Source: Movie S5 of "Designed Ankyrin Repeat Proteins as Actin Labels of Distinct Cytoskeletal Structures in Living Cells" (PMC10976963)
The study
The authors selected small synthetic proteins, DARPins, that bind actin. They introduce fluorescent versions into living cells and examine where the different DARPins locate and how this relates to their binding kinetics and to movement of the actin cytoskeleton.

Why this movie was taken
It accompanies a drug experiment on live U2OS (human osteosarcoma) cells transiently expressing mEGFP-DARPin 2356_E5, an actin-binding DARPin fused to green fluorescent protein. The cell is filmed after adding the JLY cocktail: Y27632 first, for 10 min, then latrunculin B and jasplakinolide (final 10, 5 and 8 µM). Y27632 inhibits the kinase ROCK; the other two act directly on actin. Two panels show the same cell: left, transmitted light; right, fluorescence in grey, presumably mEGFP-DARPin 2356_E5 (the panels are not labelled). The printed clock runs from 0 to 60 s over 7 frames, so about 10 s apart; what event 0 s marks is not stated. The scale bar length is not given.

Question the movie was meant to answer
In a cell treated with this cocktail, which parts of the cell, at its edge and in its interior, move over time and which do not?

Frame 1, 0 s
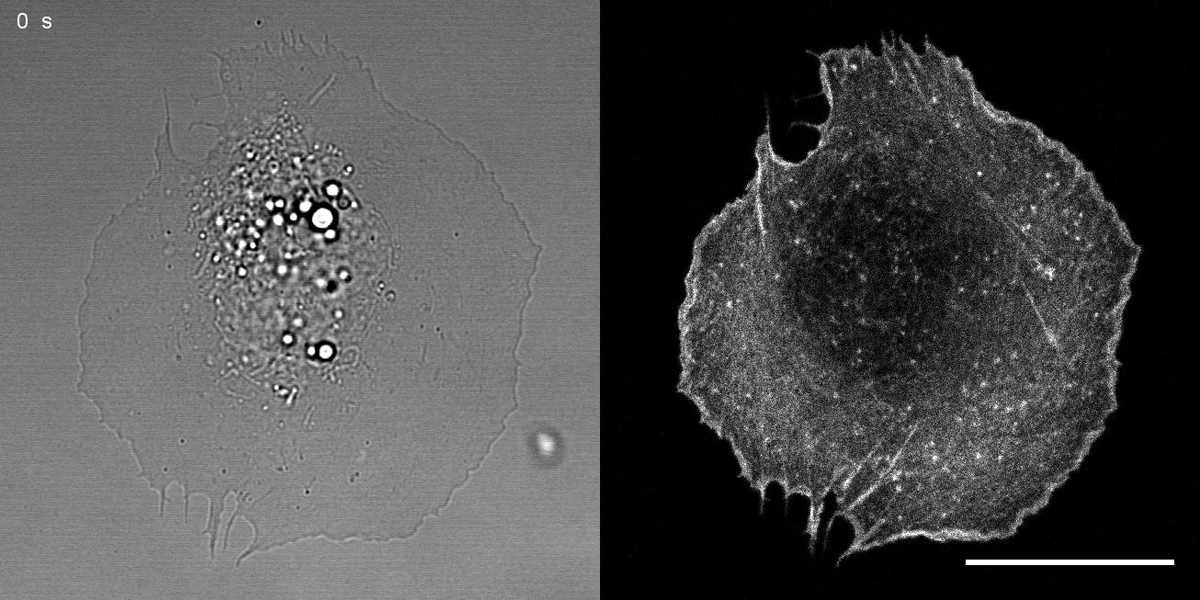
This spread U2OS cell is held in shape by actin. Normally, filaments polymerize against the membrane at its edge, flow inward and are disassembled into monomers for reuse, while myosin II, activated partly through ROCK, tensions bundles anchored at adhesions. JLY is meant to stall this cycle: latrunculin sequesters monomers, jasplakinolide stabilizes filaments, and Y27632 lowers contractility so that the stabilized network does not collapse inward. The movie asks whether actin at the edge and in the interior is arrested here, and whether organelles still move.

The cell remains broadly spread, with no sign of collapse or blebbing. The signal, presumably mEGFP-DARPin 2356_E5, marks a nearly continuous rim, probably lamellipodial, about one and a half times as bright as the cytoplasm behind it. That is unusual for this probe: the same paper reports that it labels lamellipodia poorly, and in its untreated cell on soft elastomer the signal instead falls toward the edge. A slowly binding probe would be expected to miss filaments that flow away and disassemble quickly, so the bright rim probably means edge filaments have stood still long enough to collect it; substrate could also matter. Thin processes spanning concave edges are probably retraction fibres. Inside are a fine haze (mesh or unbound probe), scattered puncta that could be endocytic patches or small actin aggregates, and a few straight bundles, mostly near the concave margins. The signal is weak beneath the thick centre, where transmitted light shows refractile droplets or vesicles and short rods, probably mitochondria. One frame cannot show whether any of this is moving.

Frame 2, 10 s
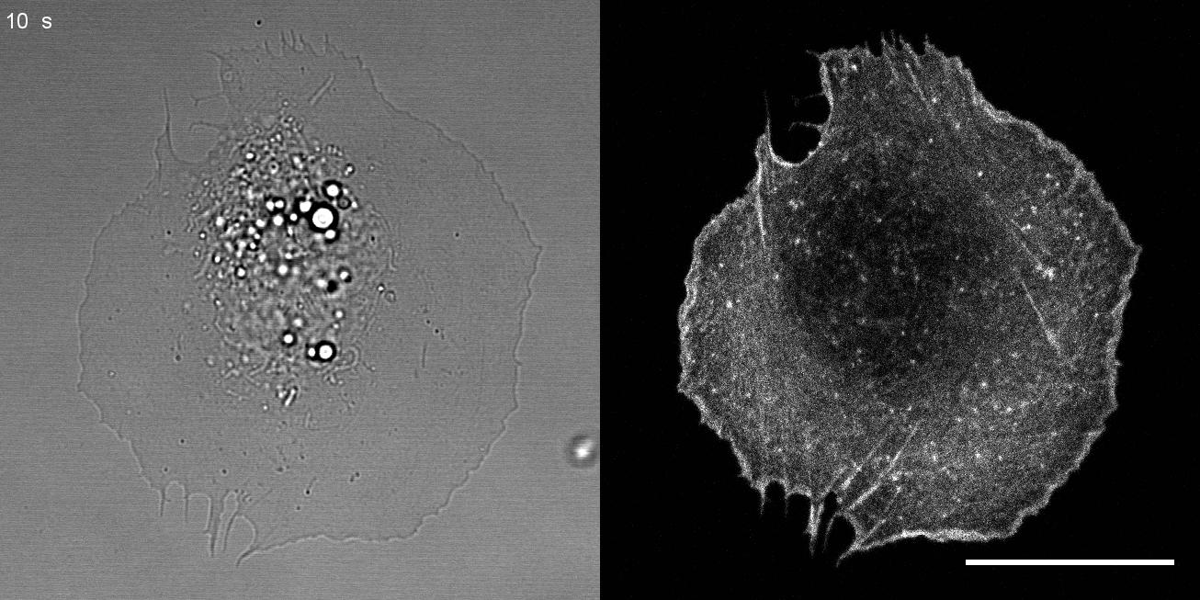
The actin at this cell's edge looks arrested over these 10 s. The rim keeps the same outline down to its small notches and points, with no visible protrusion, retraction or ruffling, and the retraction-fibre-like processes hold their positions. Inside, the straight bundles and nearly all bright DARPin puncta also stay where they were, with no shared drift toward the centre. This fits filaments that neither grow nor shorten appreciably and are not being pulled inward. Fainter spots differ between frames, but noise or slight focus changes could explain that. Ten seconds is short, though, and an arrest has to be judged over longer.

The cytoplasm is largely still too, but not frozen. More than nine in ten of the refractile vesicles in the central mass hold their places, as do the largest droplets and several dark granules in the thin periphery. A minority moves: small vesicles at one end of the central mass shift beside a rod that stays put, and a few peripheral rods and granules change position. These organelles probably move on microtubules or by thermal diffusion, neither of which needs actin turnover, while their neighbours may be tethered or crowded. Two frames cannot separate these.

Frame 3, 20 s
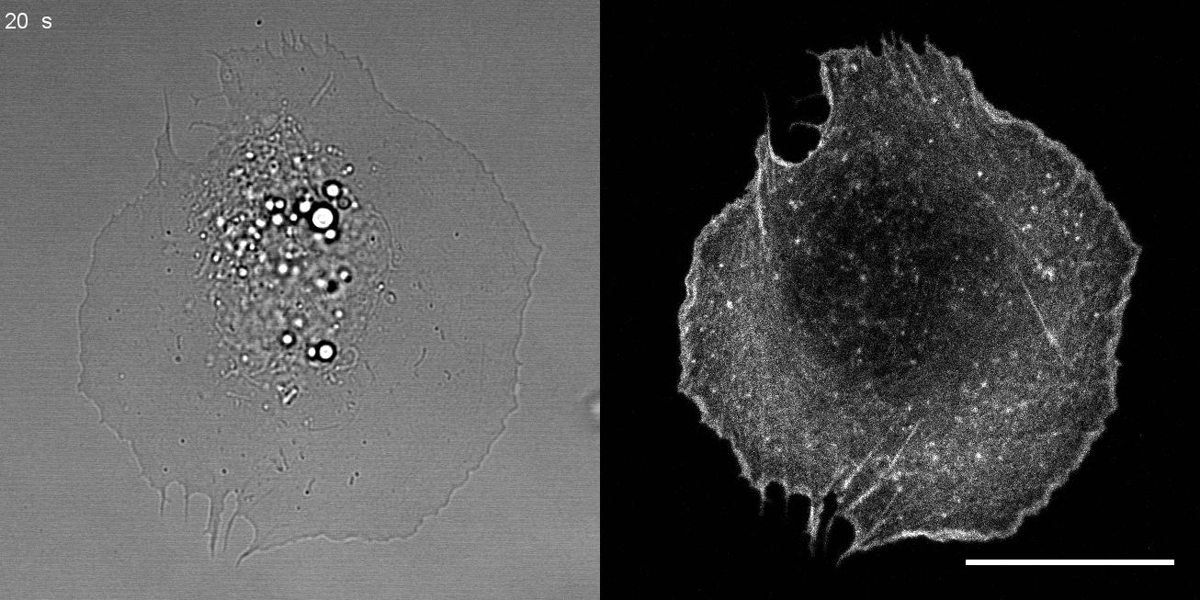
The actin network stays arrested over a second 10 s interval. The rim keeps its notches, the retraction-fibre-like processes hold their length, and the bundles running in from the concave margin keep their positions and angles. The long thin bundles near the lateral edges keep their lines too, with only small fluctuations in brightness. The brightest DARPin-marked puncta, including the cluster near a lateral edge, also stay in place and do not drift together towards the centre. In other cells, endocytic actin bursts often come and go within tens of seconds, so this persistence leans slightly towards stabilized foci. Static signal shows that filaments keep their places. It does not show whether individual DARPins stay bound, because probes could exchange on fixed filaments.

Meanwhile a minority of organelles moves. At one end of the central mass a stiff refractile rod tilts by about 20° without changing length, and a peripheral rod, possibly a mitochondrion, bends. Nearby, a fine curved thread, perhaps a tubular organelle, becomes clearer where it was hardly visible at 0 s; it may have extended or come into focus. Most vesicles of the central mass, and the largest droplets, remain nearly still, so motion is local.

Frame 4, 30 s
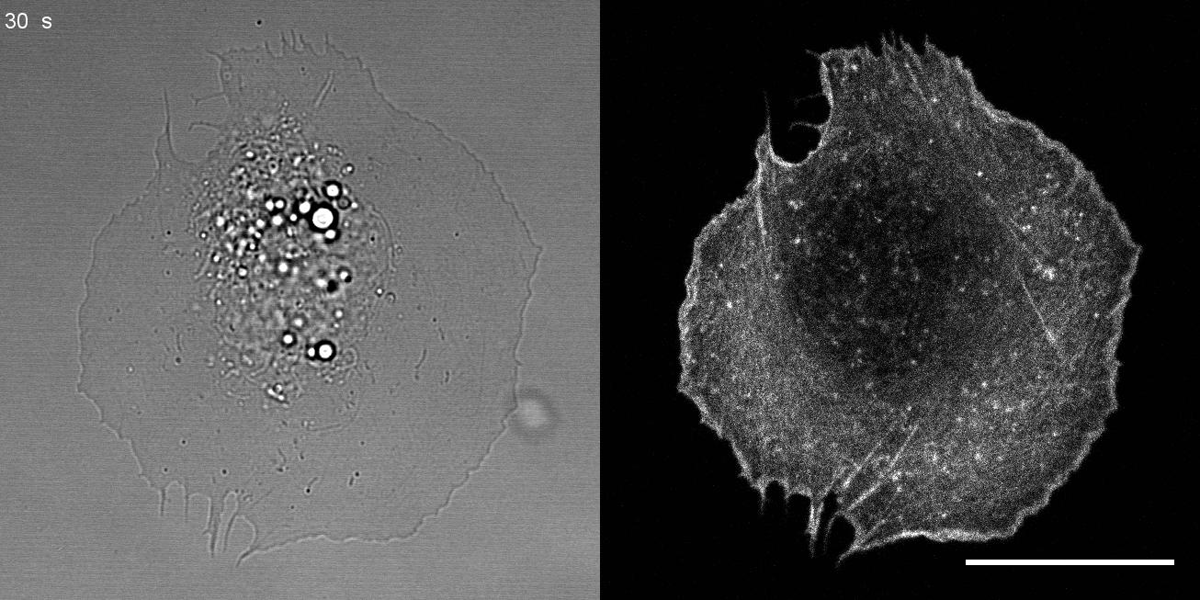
The actin network stays locked for a third interval, including in the cell's interior. Beneath the organelle-rich centre, where DARPin signal is weak, several distinct puncta keep their positions relative to one another, as do those nearer the edge and the lateral cluster. These foci are therefore probably held in the actin cortex rather than riding on mobile vesicles. The rim, the processes and the bundles at the concave margin also hold their places. The long lateral bundle is slightly dimmer but follows the same line, so noise or focus explains this better than disassembly. In other cells, lamellipodial actin flows inward at about a micrometre per minute or faster. Here the periphery shows no inward shift even at a small fraction of that, if the cell has the usual width of some tens of micrometres.

The clearest organelle motion is again local. At one end of the central mass the refractile rod swings through a large angle and shifts sideways, ending crosswise to its earlier tilt, while a vesicle next to it stays in place. Most other central vesicles hold their positions. So the whole cytoplasm is not being carried by a flow; a few organelles are moved or free to tumble individually.

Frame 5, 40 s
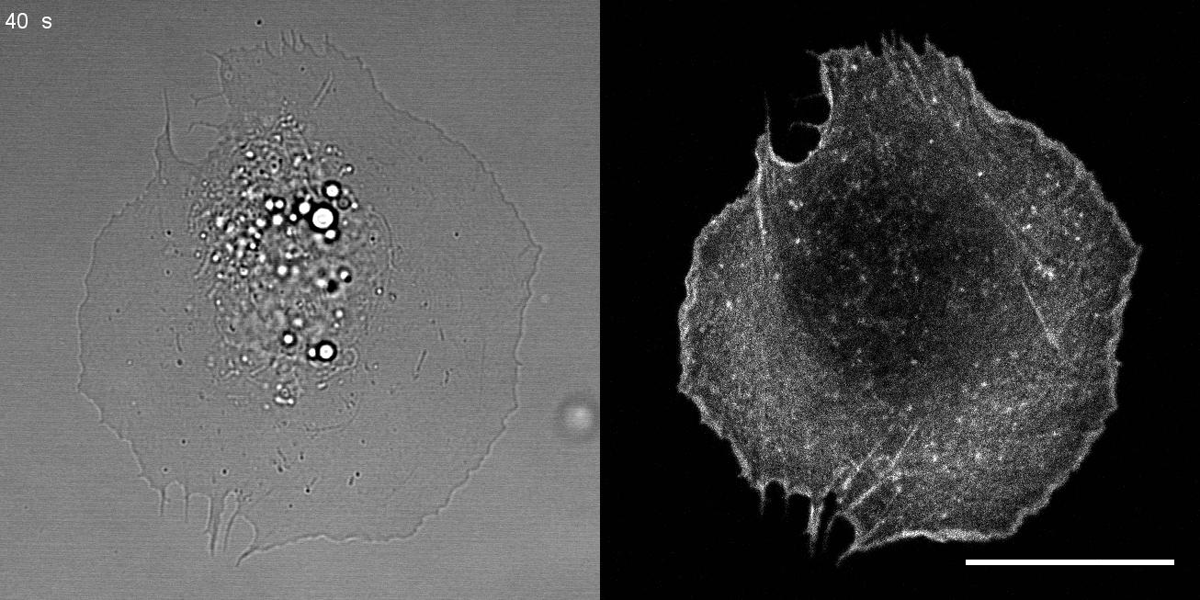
The cell's actin edge remains arrested for a fourth interval, even in its fine structure. Along one lateral margin the DARPin-rich rim splits into two closely spaced lines, perhaps a small fold or ruffle, and this doubling keeps its shape and place. In other cells, ruffles usually move rearward or flatten within tens of seconds, so its persistence fits a lamellipodial network that is neither adding filament at the membrane nor being drawn inward. The neighbouring puncta also keep their distances from the rim, again without inward drift. The rim does not move, but it has dimmed by about 7% since 0 s while the haze inside has hardly changed. Bleaching of probe that stays bound, a slight loss of focus at the thin edge, or slow loss of probe or filaments could cause this.

A few organelles do not share the arrest. At one end of the central mass the refractile rod turns further and moves outward, and a peripheral rod, probably a mitochondrion, straightens. The fine curved thread is now distinct along much of its length, either extended or better in focus. Most central vesicles, small and large, stay in place, possibly tethered or crowded.

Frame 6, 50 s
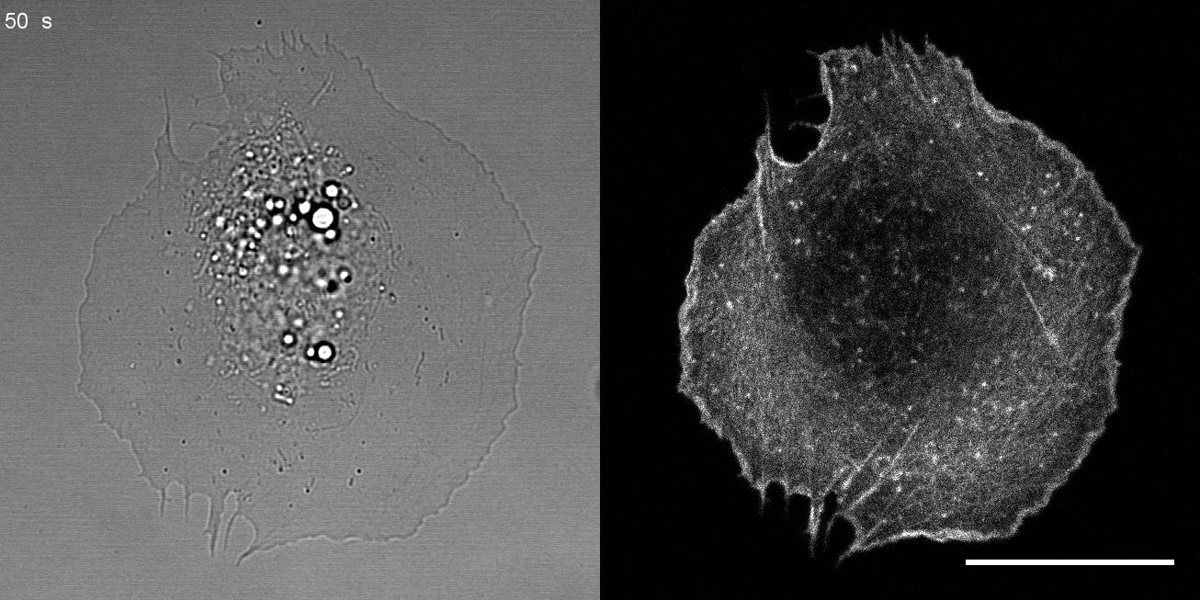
The actin network remains arrested for a fifth interval, and 50 s without visible drift now makes slow creep less likely. If this cell is some tens of micrometres across, as spread U2OS cells usually are, lamellipodial flow at a micrometre per minute should have carried features inward by roughly the width of the rim. Instead, the doubled rim keeps its spacing, and the nearby bright punctum and small cluster keep their distances from the edge. The rim has faded slightly, by about 7% since 0 s, but without narrowing, gaps or retreat, so it is not visibly dissolving as actin often does under latrunculin alone. Jasplakinolide is probably preserving existing filaments; in other cells it stops cofilin, a severing protein, from binding actin while the filament structures remain [PMC2654150]. The long lateral bundle is a little sharper, but along its old line, so this is probably focus or noise.

Organelle motion is modest in this interval. The refractile rod at one end of the central mass turns only slightly, the curved thread keeps its course, and the peripheral rods that had been bending nearly keep their shapes. Most central vesicles and the largest droplets still hold their places.

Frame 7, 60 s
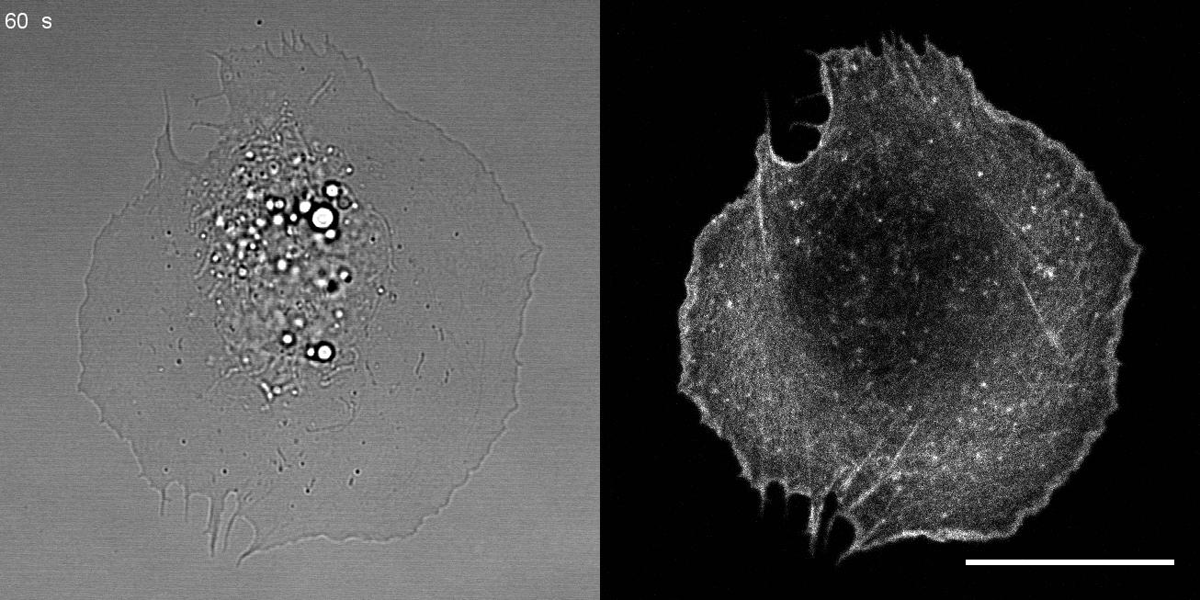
The actin network completes the minute without visible remodelling. The rim keeps its notches and doubled stretch, the processes and concave-margin bundles hold their places, and nearly all bright puncta present at 0 s remain, with their spacing kept even beneath the organelle-rich centre. Individual central puncta brighten or dim slightly, with no net gain, as noise or focus would produce. The rim has dimmed by about 9% over the minute without moving, probably through bleaching of bound probe or slight defocus, though slow loss of probe or filaments cannot be excluded. The lack of inward drift fits filaments that neither turn over appreciably nor are pulled by myosin, as expected under JLY. Without a pre-drug frame, though, the movie cannot show that the drugs caused the arrest.

One small group of organelles rearranges again: the refractile rod at one end of the central mass swings and shifts sideways, at its original length, and vesicles spread out beside it. The peripheral rods change little, and about four in five central vesicles lie where they began. So over this minute the edge and internal actin structures hold still while a minority of organelles moves among them, by transport or diffusion that evidently does not require visible actin remodelling.

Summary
In this spread U2OS cell, actin filaments shape the edge and form bundles and puncta inside. Normally they polymerize at the membrane, flow inward under polymerization and myosin forces, and are recycled. Under JLY, latrunculin should limit monomer supply, jasplakinolide should stabilize filaments, and Y27632 should lower contractility so the stabilized network does not collapse. From 0 to 60 s the DARPin-marked network behaved like such an arrested system. The rim kept its notches, the retraction-fibre-like processes kept their lengths, and the main bundles and nearly all bright puncta kept their places, with no shared inward drift. The cell neither collapsed nor blebbed. The rim was brightly labelled by a DARPin that the paper reports to label lamellipodia poorly, which fits edge filaments standing still long enough to collect a slow probe. It dimmed by about 9% over the minute without moving, while the interior haze hardly changed; bleaching, slight defocus or slow loss could explain this. Most organelles were also nearly still. A minority moved individually: vesicles and a tumbling rod at one end of the central mass, some peripheral rods, probably mitochondria, and some granules. Their motion continued without visible actin remodelling, probably by microtubule transport, diffusion or both.

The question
The movie answers clearly which visible parts move, and only partly why. At the edge, the rim, its notches and the thin processes stay in place; comparing 0 s with 60 s shows this best. In the interior, the main bundles stay, and about 97% of the bright puncta seen at 0 s are still there at 60 s. Any inward drift of peripheral actin over the minute is below about a thousandth of the cell's width; flow of a micrometre per minute would be roughly twenty times that in a 50 µm cell. The paper's untreated cell with the same DARPin, on soft elastomer, shifts its outline about four times as much per minute relative to its width, so edge motion would probably have been seen. About four in five refractile vesicles of the central mass also stay, while the small group at one end of it, peripheral rods and some granules move. The other cell differs in substrate and there is no pre-drug view of this one, so the arrest cannot be firmly attributed to JLY. Events shorter than 10 s and DARPin exchange on static filaments remain unresolved.

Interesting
1. The rim is labelled by a DARPin that in the untreated cell fades toward the edge. Stalled filaments that slow probe can finally occupy would explain it, as would substrate or cell-to-cell differences. I am fairly confident of the contrast, less of the cause. Filming one cell before and after JLY, with photobleaching of the rim, would test it and would show whether the slow dimming is bleaching.

2. Many DARPin-rich puncta last the whole minute, including those beneath the organelle-rich centre. They could be stalled endocytic patches, podosome-like foci or jasplakinolide-induced aggregates. I am confident they persist, but not of their identity. Co-imaging clathrin, Arp2/3 and cortactin, with TIRF to place them in the cortex, would help.

3. Most organelles are nearly still, large and small, while a few next to them swing or shift; one rod turns repeatedly at constant length, and a thin curved thread becomes visible near it. Size alone does not explain the difference; tethering, crowding and microtubule attachment could. The contrast is clear, the cause is not. Faster imaging with mitochondrial and lysosome dyes, with and without nocodazole, would separate transport from diffusion.

